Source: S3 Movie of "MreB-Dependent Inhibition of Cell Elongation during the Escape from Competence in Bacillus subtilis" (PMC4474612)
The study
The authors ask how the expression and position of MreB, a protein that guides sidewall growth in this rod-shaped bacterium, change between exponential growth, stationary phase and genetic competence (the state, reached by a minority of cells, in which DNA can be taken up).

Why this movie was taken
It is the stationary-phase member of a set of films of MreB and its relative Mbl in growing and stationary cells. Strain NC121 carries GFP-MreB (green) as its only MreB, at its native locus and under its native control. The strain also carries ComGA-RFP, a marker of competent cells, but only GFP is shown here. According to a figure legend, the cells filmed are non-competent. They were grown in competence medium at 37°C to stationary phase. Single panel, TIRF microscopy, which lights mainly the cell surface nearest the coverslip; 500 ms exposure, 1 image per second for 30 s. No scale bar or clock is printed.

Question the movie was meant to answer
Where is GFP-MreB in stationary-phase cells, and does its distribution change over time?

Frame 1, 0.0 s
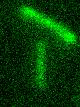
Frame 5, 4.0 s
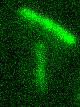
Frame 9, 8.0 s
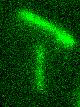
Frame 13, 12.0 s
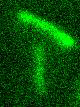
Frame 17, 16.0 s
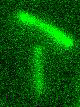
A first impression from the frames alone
The only MreB in the cell appears as a smooth pool with no resolved assemblies for 30 s. Frames: GFP-MreB is continuous along both rods in every frame, and no patch forms, stays or crosses a cell. Known: wall-synthesis-driven MreB patches in growing cells are discrete and move around the circumference, and other work reports filaments in native GFP-MreB in stationary phase too. The notes say companion films made with the same exposure show Mbl-GFP in fixed patches in stationary cells; I cannot see that here. Inference: MreB may leave membrane assemblies in stationary phase while its relative Mbl stays assembled, which would separate two proteins usually thought to work together. Alternatives are dense filaments below TIRF resolution, or free GFP released by proteolysis of the fusion, which would look equally smooth.

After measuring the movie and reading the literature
MreB lacks bright spots in resting cells
In two of two measured non-growing bacteria the wall-guiding protein MreB shows no bright spots, only weak unevenness of a few per cent, while its relative Mbl is in fixed bright spots in a companion film; the source paper itself reports this contrast.

What is untested comes first. Nothing available here shows whether stationary GFP-MreB is unpolymerised, cytosolic or intact: I found no blot, fractionation or tracking of it in the source text read, and the movie cannot supply one. There is one movie, with two measurable cells.

MreB guides sidewall growth in Bacillus subtilis and forms moving membrane patches in growing cells. The first reader saw a smooth pool in two stationary cells. In 2 of 2 cells, bright patches are indeed absent. After drift correction, fine-scale persistent contrast is 0.015-0.057 of mean brightness, against 0.35-0.46 for stationary Mbl-GFP (2 of 2 paths), 0.18-0.33 for growing GFP-MreB (2 of 2 on re-measurement) and 0.17-0.19 for growing Mbl-GFP (4 of 4 segments). Artificial spots of 30% of mean brightness, added to the real frames, are detected in over 90% of trials.

'Smooth' is too strong. My first noise model found nothing beyond noise; a stricter one did. Weak, reproducible unevenness remains in both cells early, and in the lower cell throughout, where late frames also show correlated change from one frame to the next (p 0.005-0.007). It survives separate registration. It may be faint assemblies, broad cell shape, exclusion by the nucleoid or display residue; I cannot tell. Late frames are also flattened by saturation: saturated pixels rise from 16 to 305.

The interpretation is partly supported. MreB and Mbl do differ between these films, and display scaling does not create the difference: a uniform pool twice the Mbl signal leaves its patches detectable. But the films are of different strains, one each, and disassembly is inferred. Faint filaments and cleaved GFP remain open.

None of this is new. The paper says most GFP-MreB became diffuse in stationary cells while Mbl-GFP stayed in non-motile patches. It shows this movie in S4C and Mbl in S4D, diffuse non-competent cells in Fig 2A, falling transcription in Fig 1 and the diffuse state in Fig 5. Its Fig 2B, described as diffuse, looks uneven.

The nearest other paper opened, PMC6355991, states that natural-level MreB forms diffraction-limited assemblies in all growth phases, in tension with a fully diffuse state. What is left is only the size of a weak residue in two cells. Single-molecule tracking and an anti-GFP blot of stationary cells would decide.

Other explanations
1. Faint or dense sub-resolution assemblies under or instead of a pool. For: weak residual unevenness in both cells and late correlated change in the lower one; 170-nm nanofilaments in growing cells and assemblies claimed in all phases. Against: in growing cells such assemblies give clear patches by the same metric. As main state about 20%; as a minority it is open. The weak signal could also be broad shape, nucleoid exclusion or registration and display residue (not separated).
2. Free GFP cleaved from the fusion: looks equally smooth; untested. Against, weakly: the same strain puts GFP at competent poles (Fig 2A), and in the comGA mutant (strain NC215) GFP-MreB is in patches after outgrowth (Fig 3I); neither tests non-competent stationary cells. About 10%.
3. Optics or display alone: changing scale and saturation in S3; 67% of S4 pixels at zero, which exaggerates its contrast. Against: a uniform pool twice the Mbl signal leaves S4 at 0.10-0.12, 2-3 times S3; S2, not clipped at zero, is also patchy. About 5%.
4. Upper cell is competent: 1.8 times brighter per length, 2.4 times integrated than the lower, v over 3 times in the paper; broad brighter end but no pole spot; legend says non-competent. Unlikely; needs the RFP channel. It would not explain the lower cell.

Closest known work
PMC4474612 (source, opened): same movie, same result, same MreB/Mbl contrast; nothing is left as new except the measured size of the weak residual unevenness. PMC6355991 (opened; text only, its Fig 1 not seen): same native gfp-mreB fusion (NC103) in stationary phase has no long filaments; it states natural-level MreB is in diffraction-limited assemblies in all phases. Differs in medium (LB) and strain background, and in not describing a diffuse state in the passages read. PMC7468405 (opened): 46% freely diffusing YFP-MreB by tracking, more diffusive under salt stress; different trigger. PMC11279060 (abstract only): osmotic upshift releases MreB from filaments. PMC4927096 (opened, keyword passages): stationary-phase MreB acetylation; no localization seen.

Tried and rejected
My first claim that both cells equal a smooth cell plus noise is withdrawn: a stricter null finds weak residual structure. Registration error as its cause: registering each cell separately left it in place, so jitter alone is not the cause. The first S1 path was inflated by a bright end and was re-measured. Polar cluster in the upper cell: only 3-14% brighter and broad. Brightening as biology: background and noise rise too, so display or bleach correction. Medium dependence (competence medium v LB) was considered and is only a comparison of texts.

